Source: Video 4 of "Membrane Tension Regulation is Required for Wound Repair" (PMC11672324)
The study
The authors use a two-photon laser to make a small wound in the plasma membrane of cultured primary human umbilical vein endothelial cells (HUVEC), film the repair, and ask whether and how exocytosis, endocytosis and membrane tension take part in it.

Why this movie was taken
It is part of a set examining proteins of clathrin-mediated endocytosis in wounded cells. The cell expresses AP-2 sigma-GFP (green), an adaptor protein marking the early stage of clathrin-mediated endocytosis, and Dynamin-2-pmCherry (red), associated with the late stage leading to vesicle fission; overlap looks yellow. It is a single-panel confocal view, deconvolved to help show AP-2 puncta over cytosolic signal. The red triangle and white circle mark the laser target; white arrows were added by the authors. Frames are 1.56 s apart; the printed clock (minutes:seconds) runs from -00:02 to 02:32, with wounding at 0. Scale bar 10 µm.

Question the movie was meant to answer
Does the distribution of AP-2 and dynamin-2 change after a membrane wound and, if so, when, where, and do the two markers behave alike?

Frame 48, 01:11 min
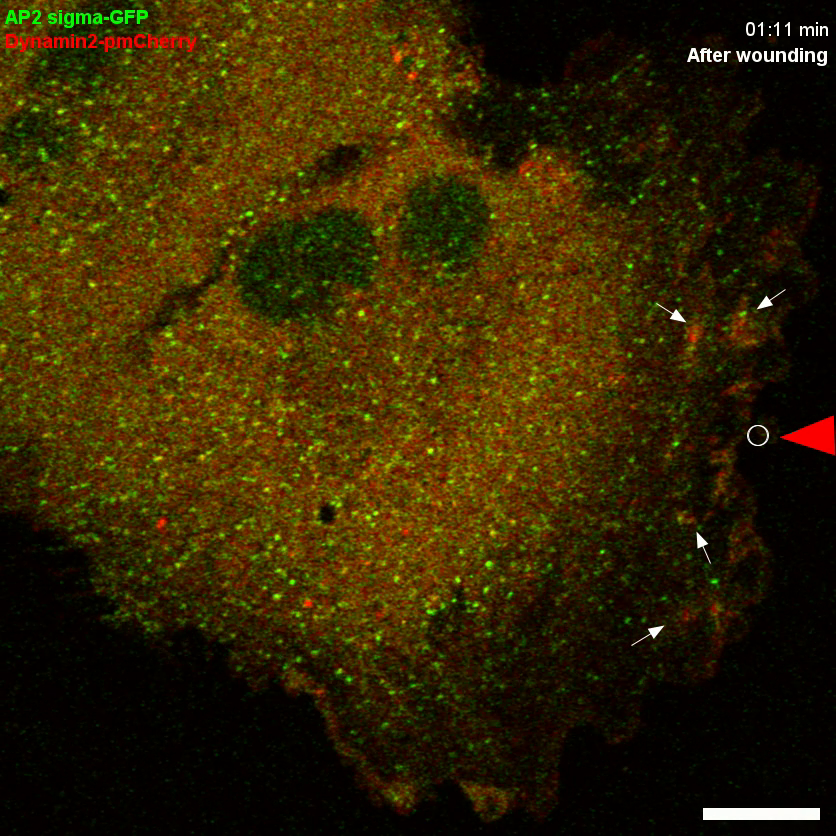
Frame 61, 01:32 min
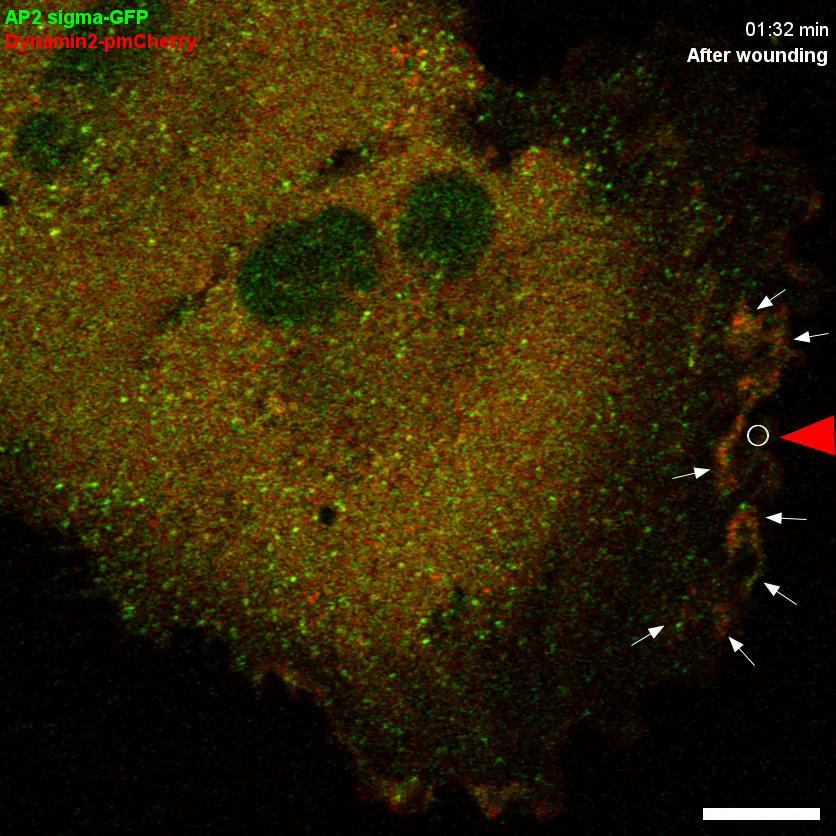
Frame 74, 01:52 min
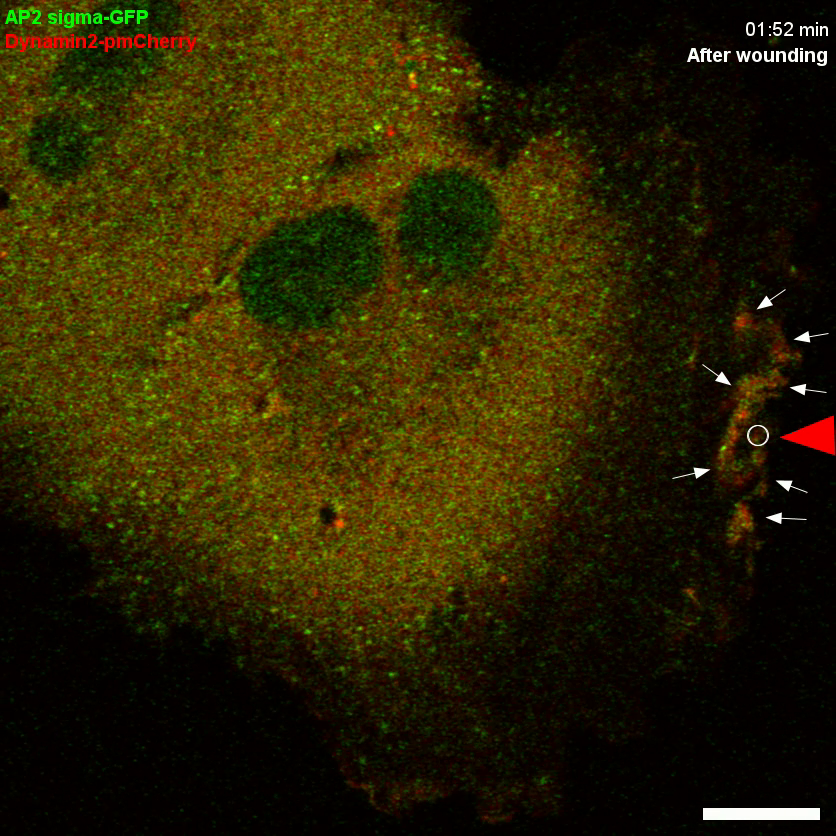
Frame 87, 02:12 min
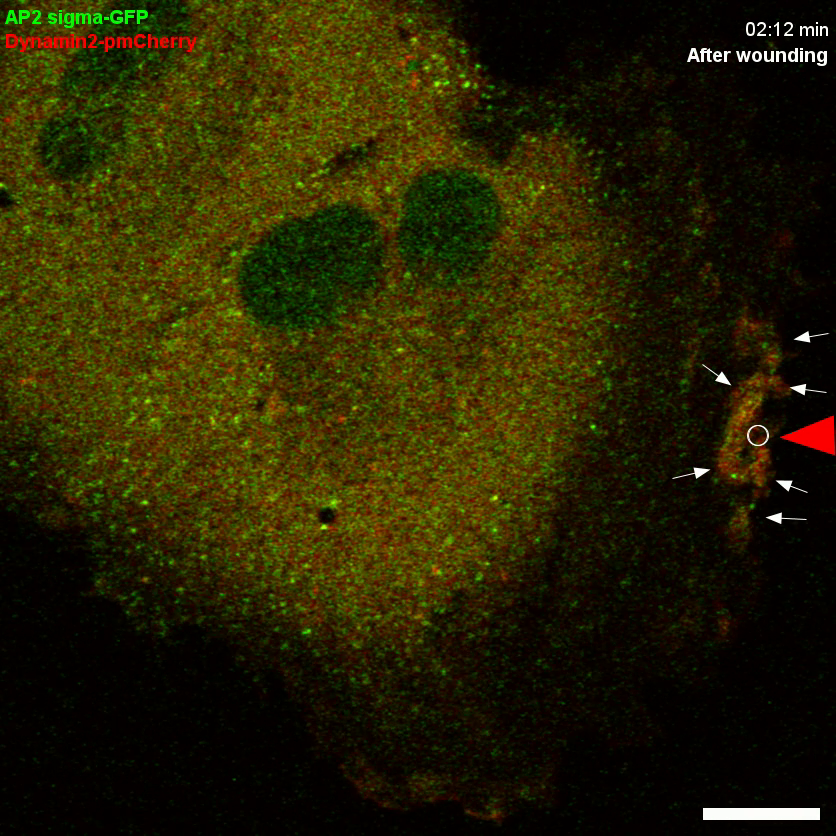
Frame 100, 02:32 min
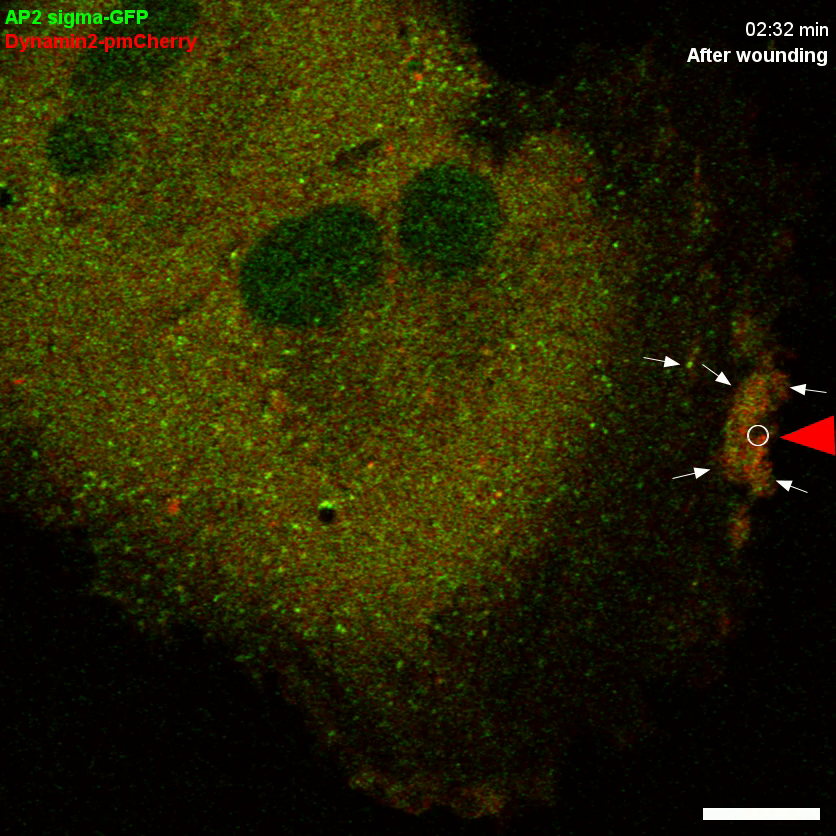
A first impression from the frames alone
Dynamin-2 and AP-2 gather at the wound itself only late, and the build-up is still present when filming ends. Neither marker concentrates at the target in the first minute. A strip about 2 µm away forms by 85-92 s, becomes a loop by 112 s and a filled patch by 146 s. Similarly wounded HUVEC are reported to reseal in about 30 s (cited in the notes), so the accumulation probably serves later remodelling, membrane retrieval or tension restoration rather than sealing. Most of the AP-2 rise is diffuse and tracks a thicker fold, with a modest dynamin-2 excess. Whether this is endocytosis or folded cytoplasm is the key open point.

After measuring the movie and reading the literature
Endocytosis proteins return late in wound-edge fold
In one laser-wounded cell the damaged edge loses both endocytosis proteins for about a minute, then a folded margin carrying them grows back over the target and is still there when filming ends, as the authors' own supplementary figure already shows.

The deciding tests cannot be run: this cell has no dye, membrane, volume, actin or cargo marker and no z-stack. So when it sealed, how thick the patch is and whether vesicles form there are untested.

What is seen, in one cell: within 3 s of the laser hit the target and the sector behind it lose both AP-2 and dynamin-2, leaving a notch 4-5 µm deep by 40 s. From about 60 s the margin returns as a strip 2-3 µm inside the target, a loop by about 110 s and a filled patch by about 146 s. Signal within 2 µm of the target runs 51/21 (dynamin-2/AP-2) before, 9/5 at 40 s, 25/13 at 87 s and 72/40 at the end. The first reader's observation stands. Its 'neither marker concentrates early' needs a correction: there was hardly any labelled cytoplasm there to concentrate in. The final gain is about twofold for each marker after allowing for red loss in the body.

A re-advancing fold fits best. The signal is mostly diffuse and tracks the margin. Against that, it stays more textured than the body and its channels stay correlated, as coated structures would also give. The optical section probably climbed as well, but unwounded edges dimmed while the wound strip brightened.

Other movies: the filled patch over the target appears in 0 of 4. A late margin-associated return appears in 3 of 4, lasting to the end in 2; in S6, and partly S3, it barely exceeds baseline. S1 has puncta behind the margin. In S2, the one dye movie measured, dye gain ends by about 48 s while rim dynamin-2 stays low to 60 s, then triples, ending 1.7-fold above baseline. That supports 'after sealing' in that cell, and shows refilling alone is not enough there.

The source paper already reports this: late accumulation after resealing, with this very cell and patch in Fig S2G. Fig S1 places resealing at 20-30 s. Fig S4H shows no obvious CAAX gain beside Amph1, which speaks against a pure fold for that protein. Methods omit retracting or drifting cells from analysis, so this movie may not bear on their counts. The same order, sealing and then actin remodelling, is known in HeLa cells and reviewed. What remains is one undescribed detail, the emptied sector and its fold, in one cell.

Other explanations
1. Clathrin-mediated endocytosis concentrated in the patch (authors' reading), about 20% as main cause. For: puncta heatmaps in 18-25 cells (Fig 1C,D), none with EGTA (Fig S4A,B), CAAX control for Amph1 (Fig 1G,H, S4G-I), correlated texture here. Against: mostly diffuse patch in this cell; AP-2 not quantified by the authors; the CAAX control was done with Amph1 only. May coexist with folding.
2. Focal shift alone, about 8%. For: lamella fading, nuclear enlargement. Against: unwounded edges dim while the wound strip brightens; it advances and changes shape; S2 and S6 margins rise with stable bodies.
3. Dyn2 recruited to actin-rich ruffles without coats, about 5% as main cause. For: edges Dyn2-rich before wounding (2.76 vs body 1.51). Against: AP-2 rises almost as much. No actin marker.
4. Late sealing plug, about 2%. Against: in S2 dye gain ends before the rim rises; untested in this cell.

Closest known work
Nearest: PMC11672324 (source, opened): same cell, same late accumulation, same post-resealing order; it calls the signal puncta. Left as new: only the description of an emptied sector re-covered by a fold, in one cell.
PMC6636100 (opened by keyword): HeLa laser wounds; dye entry back to unwounded rate at 20 s, F-actin at the wound significant from 30 s and growing over minutes; same order, different marker and cell.
PMC6802926 (opened by keyword): review of two phases, sealing in 10-45 s then regeneration by shedding or internalisation.
PMC10161044 (opened by keyword): HUVEC early-endosome exocytosis in resealing; retracting cells omitted; no Dyn2/AP-2 fold in the passages read.
PMC8509258 (abstract only): actin in resealing and restructuring.
PMC7725609 (abstract only): endophilin-A2 tubular endocytosis that helps resealing itself.

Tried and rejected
Automatic margin tracking locked onto residual laser debris and the circle (constant about +1.7 µm) and was discarded for disc signals and kymograph. Front-band mass balance is inconclusive because of bleaching and focus. S2 in-zone green (20 to 33) rises with FM4-64 and is probably channel mixing, so was not used. S3 disc 1-4 µm inward goes 14.5, 2.8 (26 s), 31.8 at the end, but S3's 4-7 µm ring only returns to its baseline (25 to 26), and S6 ends just above its baseline (upper flap 18 to 22, peak 25; lower 18 to 19, peak 23): mostly refilling. S3/S6 boxes were placed by eye. Focus shift and saturation rejected as sole causes. A check failed on a missing module.

